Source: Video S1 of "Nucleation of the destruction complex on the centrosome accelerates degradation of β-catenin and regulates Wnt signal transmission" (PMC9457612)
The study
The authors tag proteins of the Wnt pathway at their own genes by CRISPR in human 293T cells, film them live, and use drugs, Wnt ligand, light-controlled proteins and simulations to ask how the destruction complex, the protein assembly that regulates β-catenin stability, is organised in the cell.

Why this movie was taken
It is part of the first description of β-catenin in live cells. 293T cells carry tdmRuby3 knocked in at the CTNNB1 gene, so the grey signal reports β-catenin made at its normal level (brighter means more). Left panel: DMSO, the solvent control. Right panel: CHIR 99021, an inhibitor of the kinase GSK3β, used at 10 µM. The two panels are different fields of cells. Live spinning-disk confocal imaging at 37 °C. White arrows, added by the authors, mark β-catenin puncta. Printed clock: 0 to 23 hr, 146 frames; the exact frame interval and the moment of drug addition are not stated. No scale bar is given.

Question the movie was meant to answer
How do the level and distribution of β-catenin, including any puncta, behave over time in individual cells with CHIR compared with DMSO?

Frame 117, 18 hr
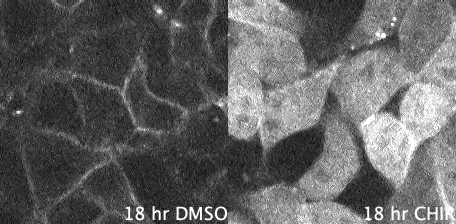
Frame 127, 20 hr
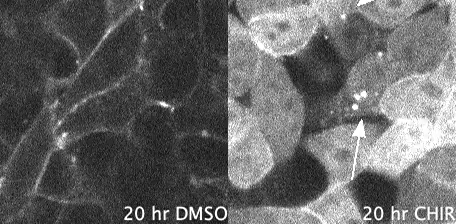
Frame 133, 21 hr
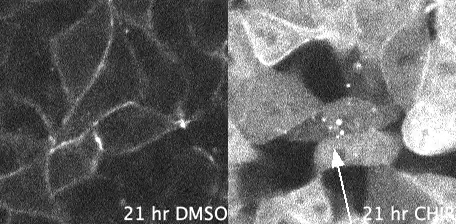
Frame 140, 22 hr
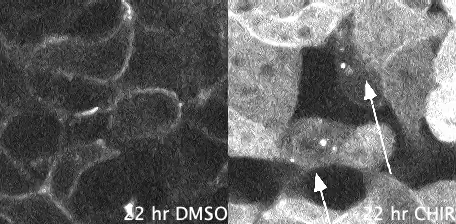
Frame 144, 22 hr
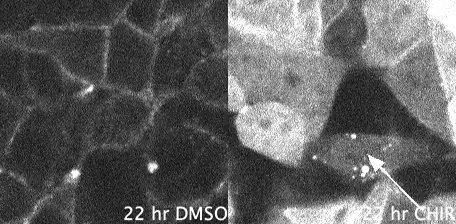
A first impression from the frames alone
The puncta-bearing CHIR cell seems to lose diffuse β-catenin while its neighbours stay high. Seen: over about five hours this cell goes from roughly four-fifths of the typical diffuse level (about 20 hr) to about 60% at the end, keeping bright puncta, while surrounding cells stay flat or bright. Inference: low expression of the tagged allele predicts a constantly low cell, not a falling one. A fall with GSK3β inhibited would suggest renewed destruction, sequestration of soluble protein into bodies, or local loss of drug effect. The main alternative is that the cell spreads thinner in the gap and fills less of the optical section.

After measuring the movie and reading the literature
Dotted cell dims, perhaps because it spreads
One drug-treated cell with bright β-catenin dots becomes about a quarter dimmer in its diffuse signal late in the movie, just as it is exposed and stretches across a gap, so thinning is the likeliest cause, although a single image plane cannot rule out real loss of the protein.

CHIR blocks GSK3β, so β-catenin should build up. The paper's point with this movie is that cells keeping β-catenin puncta resist that build-up (legend; Fig S1B). The lead asked whether one such cell goes further and loses diffuse β-catenin late in treatment.

The test that would decide this, a z-stack with a volume marker, cannot be run on this movie. What follows concerns one cell.

Two puncta cells are present. Cell A is small, very dim and in the upper gap. Cell B has more puncta, enters from the top around frame 114 and ends in the lower-centre gap. The reader's numbers fit B. With puncta masked and background removed, B stays at 79-88 grey units from frame 117 to 137, then falls to 59-67 by frames 143-146, while a dim puncta-free neighbour stays near 72-84 in three-frame means. The dimming is real in the pixels, about 20-28%, but it is a late step of roughly an hour and a half, not a five-hour slide.

The cause is untested. Geometry fits best. The step coincides with B being uncovered and stretching across a gap. Its visible area rises from about 1,500-2,100 to 3,300-4,200 pixels, and diffuse mean times area does not fall; part of the early cell may be hidden, so this does not prove conservation. Its right end fades gradually while its upper edge is sharp. Cell A dips by about a quarter and partly recovers within about an hour as its outline changes.

Several measurements go against that reading. I first took puncta-free cells to swing as much as B, but checking the boxes showed those extremes rest on single doubtful frames. Without them, all four of four puncta-free cells swing less (ratios about 1.16-1.23) than B (1.35). Both of two puncta cells dim. B's brighter interior dims as well as its margins. No puncta-free cell making the same move into a gap was measured. I therefore hold geometry at about 60% and leave real loss about one chance in six.

Sequestration into puncta is not established, since masks, focus and the visible share of the cell change. Videos S2 and S3 use light-activated LRP6 and hold no matching case.

The paper gives no within-cell trace for puncta cells and, in the Methods read, no volume normalisation. An endogenous β-catenin study in HAP1 cells reports heterogeneous CHIR responses but no puncta. What is left as new is a single unnormalised dip, not evidence of renewed destruction.

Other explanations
1. Haze and overlap alone. For: B lies against bright L and N until ~frame 140, and puncta show inside N's outline at 138-139. Against: B was already 79-88 in frames 117-127 with no visible overlap in the box, and gap haze is only ~3-11 units. ~10% as sole cause.
2. True loss of diffuse β-catenin (renewed destruction or local loss of drug effect). For: monotone late fall in B, larger than in 4 of 4 puncta-free cells; A also dims. Against: one cell, coincident shape change, visible integrated diffuse signal does not fall, and A partly recovers. ~18%.
3. Sequestration into bodies. For: puncta excess 10-16k (125-127) to 21-49k (141-145). Against: more of the cell is visible, masks and focus vary, frame 146 gives 8k because the cluster lies outside the mask. ~7%.
4. Bleaching, global focus or display rescaling. Against: neighbour R and background steady. Under 5%.

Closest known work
PMC9457612 (source, opened): nearest result; same cells, puncta cells dimmer than neighbours in CHIR. Left over: only a within-cell fall over time, seen in one cell and unnormalised.
PMC8341982 (opened at passages): endogenous SGFP2-CTNNB1 in HAP1 with 4-8 µM CHIR; heterogeneous responses, no plateau at 8 µM, no puncta seen, so no equivalent cell.
PMC4773256 and PMC12485674 (not opened, abstracts): Axin puncta under tankyrase inhibitors, described as degradation-competent and as impeding turnover respectively; different drug.

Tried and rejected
My first claim that puncta-free cells swing as much as B did not survive checking: the 36-45% figures rest on single extreme frames, and several boxes meet arrows or edges. Bleaching, contrast rescaling and repeated frames rejected. First area masks took in neighbours and were redone. Thin margins as the whole cause rejected, since B's interior dims too. Cell A's frame 146 value (78) is a misplaced box. A's early frames 121-124 have changing surroundings and are not used. The rank-correlation p-value for B is not used because frames are not independent.

